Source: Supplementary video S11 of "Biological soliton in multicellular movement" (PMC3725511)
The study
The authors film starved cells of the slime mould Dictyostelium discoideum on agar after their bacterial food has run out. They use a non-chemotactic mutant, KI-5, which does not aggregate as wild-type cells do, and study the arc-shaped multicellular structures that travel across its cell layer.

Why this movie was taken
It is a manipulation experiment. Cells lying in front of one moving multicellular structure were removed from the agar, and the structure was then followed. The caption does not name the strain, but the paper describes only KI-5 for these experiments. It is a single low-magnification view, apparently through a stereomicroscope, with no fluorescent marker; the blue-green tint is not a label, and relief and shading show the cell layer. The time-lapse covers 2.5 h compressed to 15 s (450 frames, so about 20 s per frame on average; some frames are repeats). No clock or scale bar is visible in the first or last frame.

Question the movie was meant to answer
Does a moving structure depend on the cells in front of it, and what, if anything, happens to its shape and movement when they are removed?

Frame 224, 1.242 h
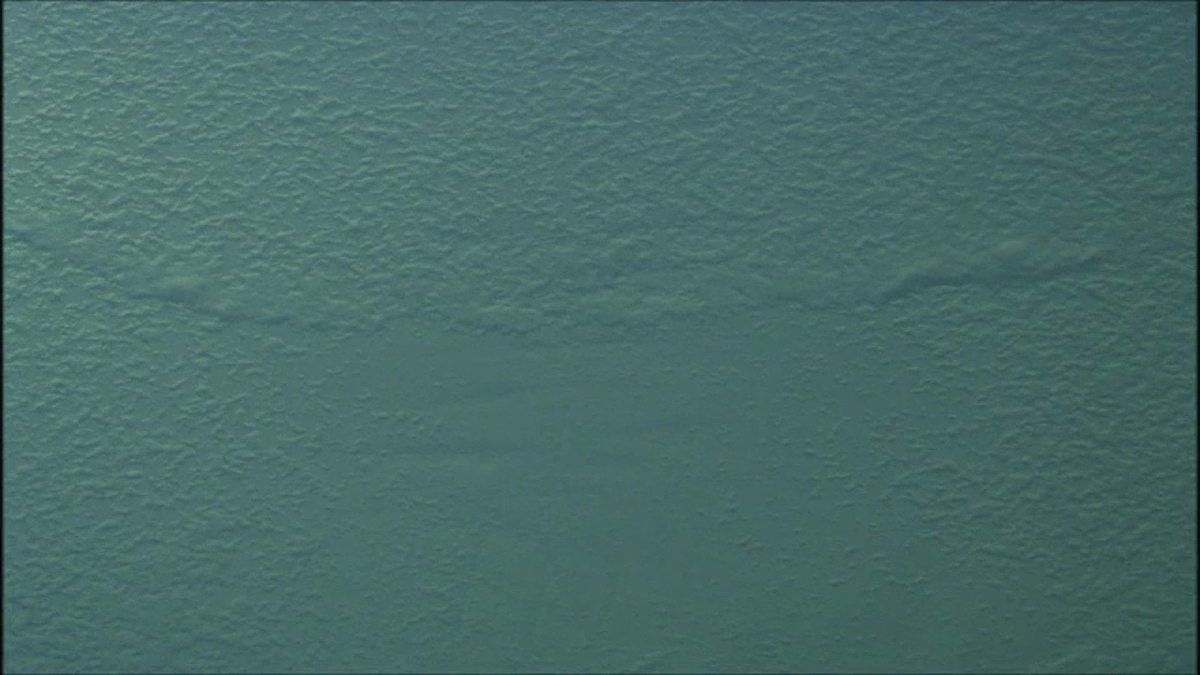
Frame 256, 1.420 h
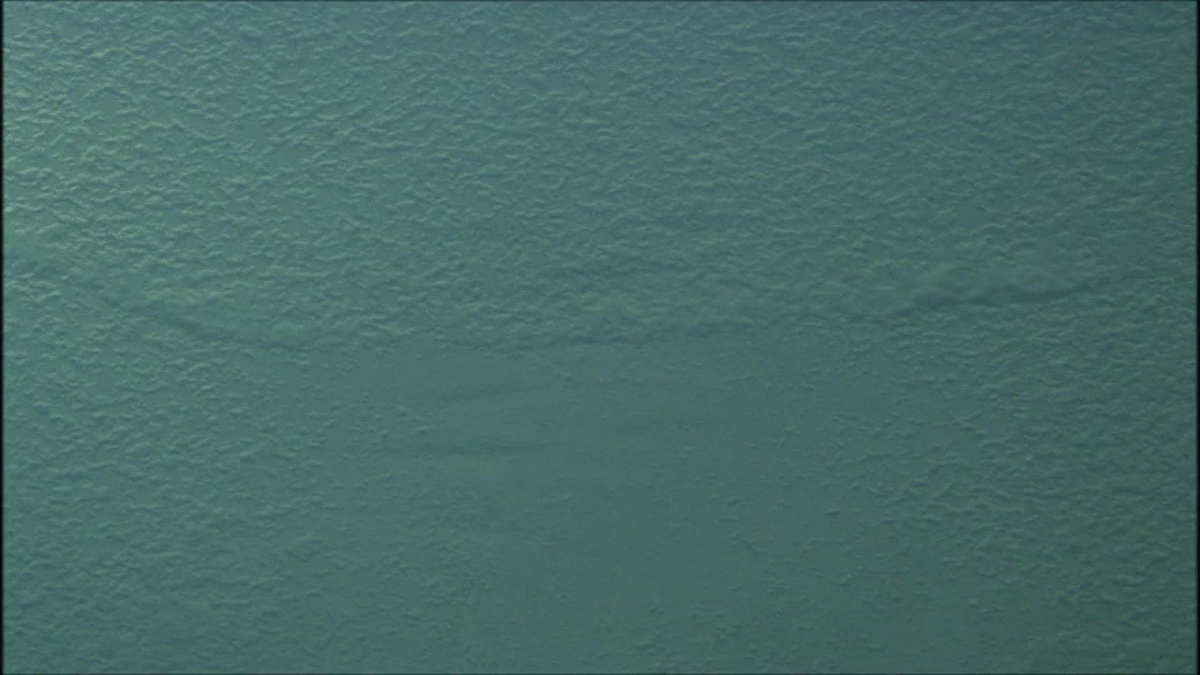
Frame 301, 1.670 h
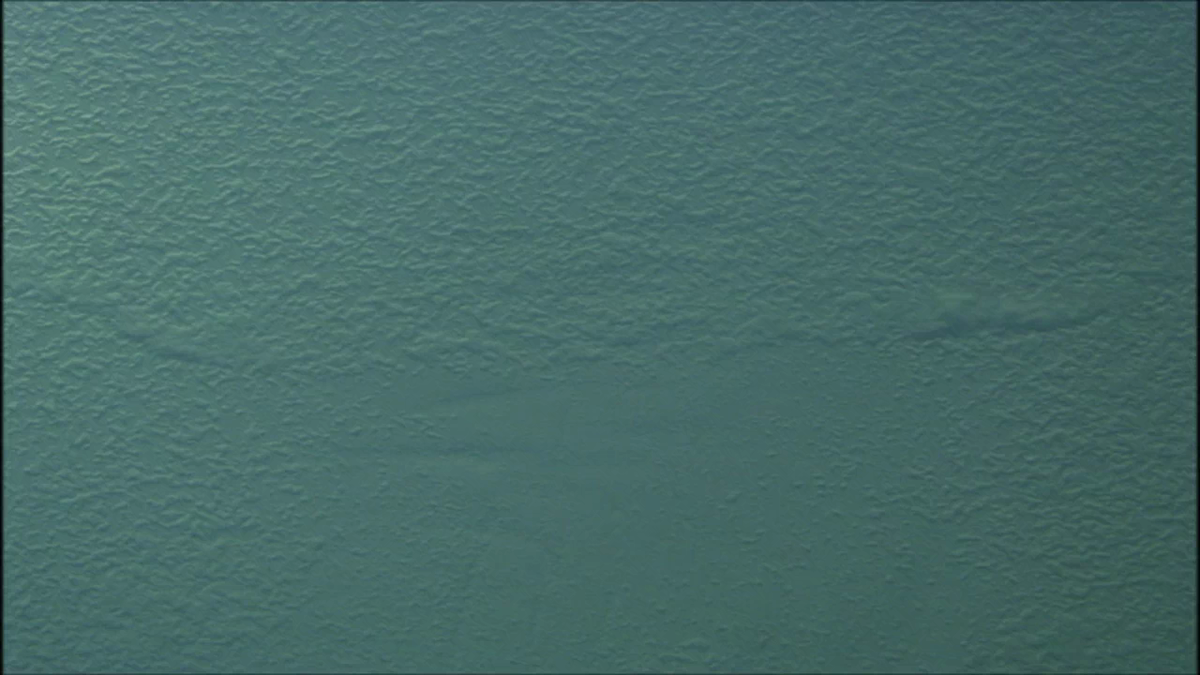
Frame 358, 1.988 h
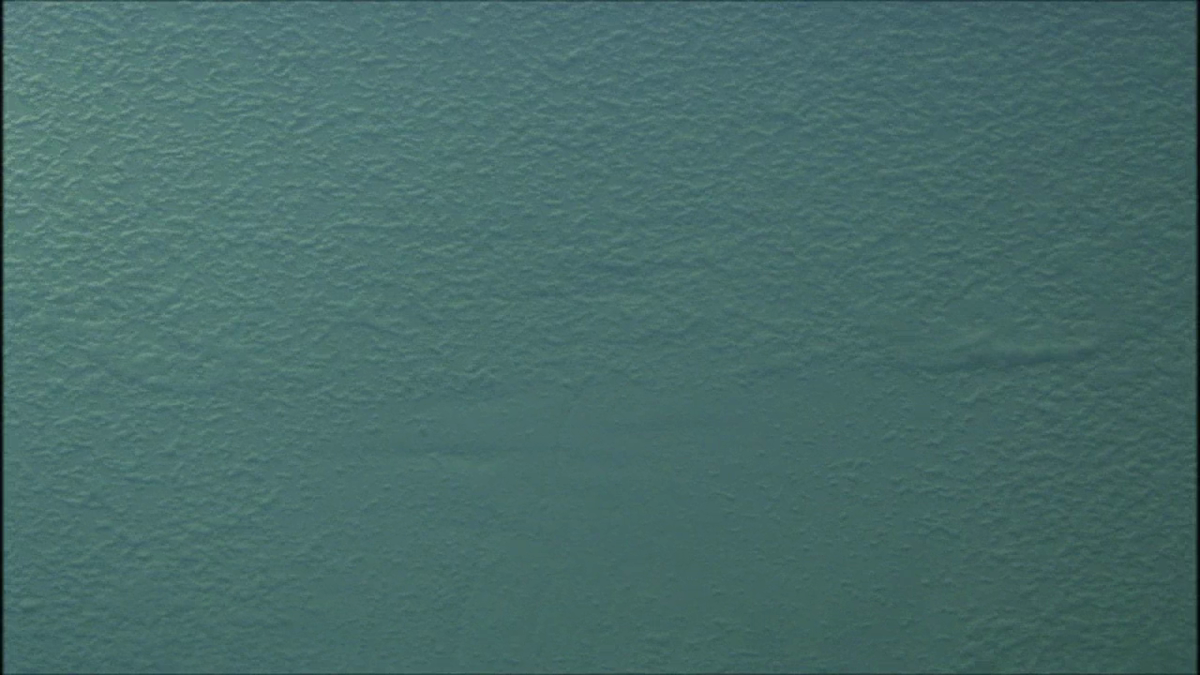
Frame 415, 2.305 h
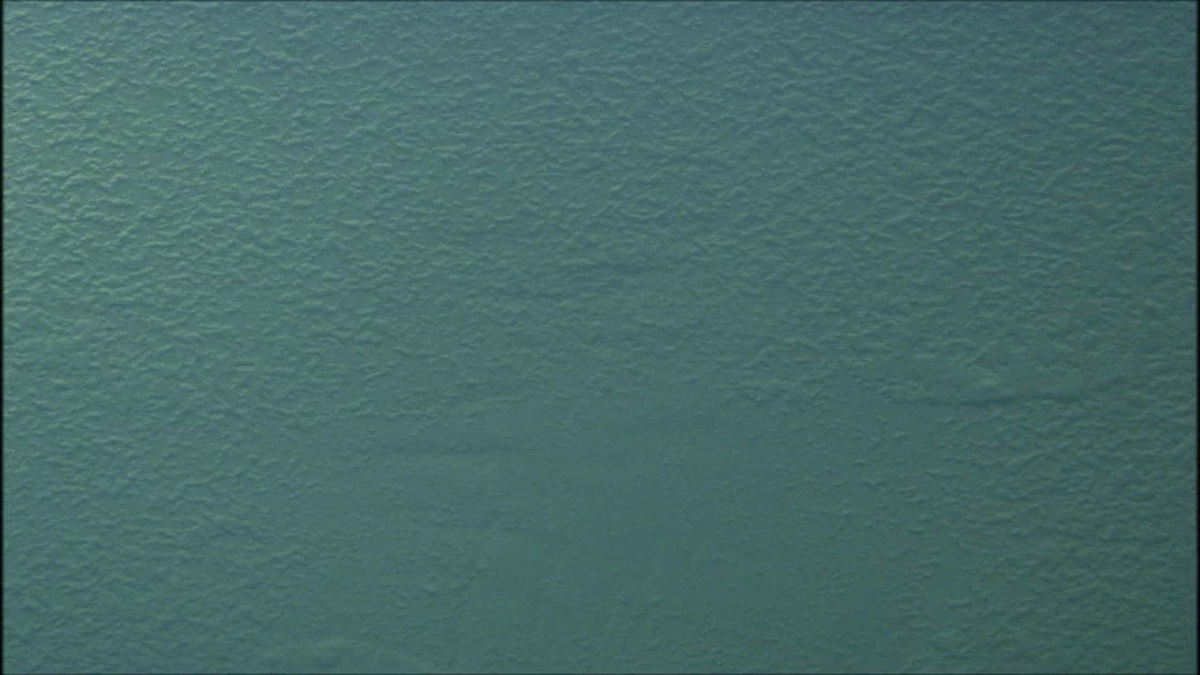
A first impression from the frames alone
Collapse spreads sideways along the front into a stretch that still has cells ahead. Seen: after the middle fails, this flank thins first at its gap-side end, then shortens outward, and its last faint line is gone by the frames around 2.3 h. Its outer part never faced bare agar. Inference: loss of a neighbouring segment may destabilise a band laterally, either through erosion from a free end or because a fragment needs a minimum length or mass. That would make support from neighbours along the front a second requirement besides cells ahead. Earlier fading at this same end recovered while the band was still joined to the middle, which fits this idea.

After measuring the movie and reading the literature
Moving cell band dies beyond the cleared patch
After cells were scraped away in front of a travelling slime-mould band, its left part also vanished although the outer end of that part still had a normal-looking cell layer ahead, but over that layer the loss did not run sideways in order, so spread from the failed middle is not shown.

The proposed sideways spread needs one test above all: over ground that still has cells, the band should be lost in order, from the gap outward. That test came out against it. In the stretch over normal layer, half-strength is reached at frames 200, 316, 318, 151, 202 and 207 going outward from x=208 to 58, which is no order (six bins). The gap-side end stays at x=208 in three of three sampled frames, and then the remainder drops below threshold together. By eye there is a small creep of about 40 px.

Much of the first reader's description is nevertheless right. With the image straightened along the moving front, the band is one ridge to frame 211. The left piece then shortens on its gap side: x=418 at frame 241, inseparable from the middle at 251 and 261, 388 at 271, 328 at 281-291, 208 at 301. It is below threshold from 331, about 1.8 h, with traces by eye to about 2.1 h. The layer ahead of the outer part was normal by texture: 30 of 30 same-place before/after ratios lie between 0.89 and 1.21. Texture is not a cell count.

The visible shortening, however, happens mainly between x=420 and 240, where the layer really was thinned, with most ratios at 0.16-0.8. Local lack of cells, the paper's own explanation, suffices there. Local texture is not the whole story: over the entire front it does not predict time of loss (rho 0.23, n=26).

What killed the outer piece is untested. It looks weak and intermittently broken, in 6 of 11 sampled frames, but continuous in the other five. In S4, with no removal, one of two small free-ended bands faded on undisturbed layer and the other lasted, weakening. In S2 free-ended bands appear and grow, though I did not count them. A free end is therefore not enough to kill a band. A minimum length remains possible, but the right remnant, only about 0.5 mm by threshold, survives to the end; it is a poor control because a second band joined it.

The paper reports thinning and disappearance; Fig. 3c shows the flank fading without comment. Later work on these cells describes band maintenance and free-ended bands, with no cutting test in the parts I read.

My reading: thinned ground explains the inner shortening, and a weak outer remnant then fails for a cause this film cannot identify. This is one flank of one band, without an uncut control. Cutting bands to set lengths on an intact layer would decide it.

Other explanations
A. Sideways erosion from a free end (15%). For: the gap-side end goes from 418 to 208 between frames 241 and 301, and by eye creeps a further 40 px. Against: no order in 6 bins over intact layer; the end is fixed at 208 in 3 of 3 samples; it is not separable at 251 and 261; the outer part goes before x=148-208; the steps average 3.5 px/frame (about 60 um/min), faster than the paper's 20 um/min band speed, which does not suit cell-by-cell erosion. Half-strength times give a slower 1.3 px/frame. Free-ended bands persist in S2 and in 1 of 2 cases in S4.
B. Minimum length or mass (18%). For: nearly simultaneous loss of the last piece; in S4 the smaller of 2 bands dies. Against: the right remnant (x=958-1018 by threshold, about 0.4-0.5 mm) is still there at frame 441, though a second band fed it. Needs cut fragments of set length; cannot be run here.
C. Hidden thinning or altered agar beyond the scraped patch (10%). 30 of 30 ratios near 1 argue against, but texture may miss modest changes in density or cell state, and the lower left was disturbed.
D. Lighting or viewing artefact (2%). Stable brightness and fixed-patch texture argue against; the band runs off the left edge, so its true outer end is unseen.
Geometric carry along the tilted front is about 0.2 px/frame (my estimate), too slow for the retreat.

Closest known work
Nearest: PMC3725511 (opened, read), the same film; reports thinning and disappearance after removal. Left as new: only the description that the flank beyond the patch is lost over normal-looking layer, without clear sideways order.
PMC7213982 (opened in part): KI-cell travelling bands, thickness along travel 200-700 um with speed independent of it, turnover by contact following. No test of lateral fragments in the parts read.
PMC13710842 (opened at passages): KI bands under continuous cell supply; bands with free ends never develop into spirals on their own. No cutting or erosion test in the passages read.
Searches on band stability in active matter gave nothing relevant.

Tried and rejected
First texture ratio suggested 20-25% thinning ahead of the outer flank; fixed-patch and same-place tests showed mainly the illumination gradient. First ridge tracker chose wrong slopes; replaced by straightening. My earlier claim of a clear break at x 88-118 is narrowed: it is present in 3 of 11 sampled frames, with the outer part missing or shortened in 3 more. My earlier retreat speed of 1.5 px/frame is replaced by the two values given under rivals. Threshold runs allow single-bin gaps, so short breaks are undercounted. Not run: tracking and counting of free-ended bands in S2 and S3 (call budget). Cannot be run: cut fragments, uncut control.

